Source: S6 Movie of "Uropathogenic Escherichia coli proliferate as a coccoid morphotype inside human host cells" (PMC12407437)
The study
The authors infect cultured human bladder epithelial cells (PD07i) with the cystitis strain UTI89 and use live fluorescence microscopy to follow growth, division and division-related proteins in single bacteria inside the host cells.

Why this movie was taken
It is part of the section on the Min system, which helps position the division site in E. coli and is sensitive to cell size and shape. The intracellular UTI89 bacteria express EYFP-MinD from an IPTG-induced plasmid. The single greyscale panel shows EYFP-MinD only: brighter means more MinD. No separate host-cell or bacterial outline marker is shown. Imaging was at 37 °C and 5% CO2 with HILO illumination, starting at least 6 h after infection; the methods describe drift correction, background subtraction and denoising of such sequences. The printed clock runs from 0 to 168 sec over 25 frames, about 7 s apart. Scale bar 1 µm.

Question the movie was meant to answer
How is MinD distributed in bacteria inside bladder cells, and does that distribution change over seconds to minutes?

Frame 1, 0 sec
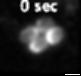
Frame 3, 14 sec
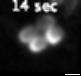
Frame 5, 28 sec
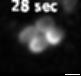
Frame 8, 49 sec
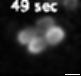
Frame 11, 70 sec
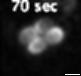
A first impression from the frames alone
Touching cells split into a dim, fast pair (about 35 s) and a bright, slow pair (about 100 s). Seen: the outermost dim cell rebuilds its outer cap near 49, 84, 119 and 154 s, and its dim neighbour cycles at a similar rate. The brighter round and elongated cells take roughly 100 s or more per cycle. The brightness and period groups coincide, although all four share one host-cell neighbourhood. Established: period depends on the MinD:MinE ratio, and raising MinD relative to MinE slows oscillation. Inference: these may be two sister pairs that inherited different plasmid or protein amounts, so the slow rhythm would reflect reporter dose rather than intracellular life. Depth or focus could also explain the brightness, and there are only four cells.

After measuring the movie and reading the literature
Dim bacterial pair cycles fast, bright pair slowly
In one cluster of four bacteria inside a bladder cell, two dim touching ones move the division-site protein MinD back and forth in step every 36 to 37 seconds, while two brighter neighbours hold it in place longer and switch irregularly; why they differ was not tested.

MinD helps place the division site in E. coli and normally swings from pole to pole. The first reader saw two dim bacteria swinging fast and two bright ones slowly, and proposed that reporter dose sets the pace.

The tests that would settle the cause could not be run: nothing marks the septum or lineage, dose per cell was not measured, and no other movie shows MinD.

The contrast itself is seen. Two of two dim cells cycle every 36 and 37 s, stable over 60 choices of region and matched by autocorrelated noise in 0 of 200 runs each. Two of two bright cells lack this rhythm (1% or less of variance); their three complete dwell intervals are 62.5, 67.9 and 32.2 s. Autocorrelated noise fits as well as the bright cells' data in 31 and 18 of 200 runs, so 'about 100 s per cycle' should be read as slow, irregular switching. Both dim cells were dimmer than both bright cells in 60 of 60 regions. Drift, repeated frames and cross-talk do not explain this.

Two results weaken the dose reading. Brightness fails to rank period within two of two pairs: the left dim cell is brighter than the top with the same period, and the brighter lower cell is usually the faster one. And the dim cells fill their outer caps together, with an offset of 0.3 s, so they may count as one observation.

That mirror pattern resembles the symmetric oscillation described around septum closure. The upper pair may be a late-dividing cell or recent sisters. This is inference. Against an open connection, their junction is notched at least as deeply as the lower pair's, and the authors draw a boundary there. The merged inner zone may be blur. The authors' own reading, size, fits lengths of about 1.39 and 1.28 um, but that gap is below the blur. Dose keeps support from simulations. Focus may dim the top cell but cannot set a period.

Much of the contrast is already in the source paper. Fig 3g shows the lower cells as irregular, and Fig 3e probably shows the top cell (eye-read correlation 0.93). The brightness grouping and mirror phase were not found there. The blot gives only a bulk reporter level. PMC1484588 already expects period to vary between cells through uneven inheritance. What remains is a small case, four cells in one movie, best tested as period against brightness, length and septum state in the authors' 71 cells.

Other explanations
REPORTER DOSE (first reader), 0.3. For: dim below bright in 60/60 regions; simulated period rises with MinD (31 to 48 s at 1.2-fold; same direction). Against: no ranking within 2 of 2 pairs; experiments less clear than simulations. Untested: per-cell dose, MinE, and whether the plasmid also carries minE.

LENGTH ALONE (authors), 0.2. For: 2.78 um upper pair against 2.56 um lower pair, about 1.39 and 1.28 um per cell, either side of the authors' 1.3 um. Against: 0.1 um is well below the image blur (edges 0.3-0.8 um), and per-cell values are pair lengths halved.

DEPTH OR FOCUS, as the cause of brightness only. For: the dimmest cell's outer edge is blurred (0.78 um). Against: the other dim cell's edge is sharp (0.33 um; bright cells 0.32 and 0.50). It cannot set a period. Not enough alone.

CROSS-TALK, below 0.03. Against: no shared rhythm between pairs and the synchronised outer caps are over 2 um apart.

GENTAMICIN, below 0.05. Lengthens Min period in culture (abstract); would need unequal entry into touching bacteria. Untested here.

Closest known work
NEAREST: PMC12407437 (opened), the source: same cells, regular versus irregular plotted and explained by size. Left as new: the brightness grouping (4 cells) and the mirror phase lock of one pair.

PMC1484588 (opened, passages): simulations, period 20 to 48 s as MinD goes from 0.8 to 1.2 times wild type; expects cell-to-cell period differences from uneven MinD:MinE partitioning. Same idea as the finding; model only.
PMC4446092 (opened, passages): reviews and models symmetric second-order oscillation at septum closure and switching in short cells; lower Min concentration removes the stationary phase and shortens the period. Same pattern as the upper pair; not intracellular.
PMC11613459 (opened, passages): periods more variable in shorter cells; describes switching below 2.7 um (Fischer-Friedrich 2010). Culture.
PMC12263437 (opened, passages): period rises with MinD in simulation, less clear in experiment.
PMC10369030 (opened, passages): review, periods 40-120 s, dependent on strain and MinD/MinE ratio.
PMC2749335 (opened, passages; claim from abstract): gentamicin lengthens the period.
Raskin and de Boer, Juarez and Margolin, and Fischer-Friedrich originals were not read.

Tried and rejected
Rejected: drift and repeated frames; cross-talk; hidden 36 s rhythm in the bright cells or slow rhythm in the dim ones; region choice as the source of the period or brightness split. Dropped: a true 100 s rhythm in the bright cells, which autocorrelated noise matches in 31/200 and 18/200 runs; my first shuffle test, too lenient; merged inner zone as evidence for open cytoplasm, since the upper junction is notched as deeply as the lower; anticorrelated totals (-0.26), not decisive.

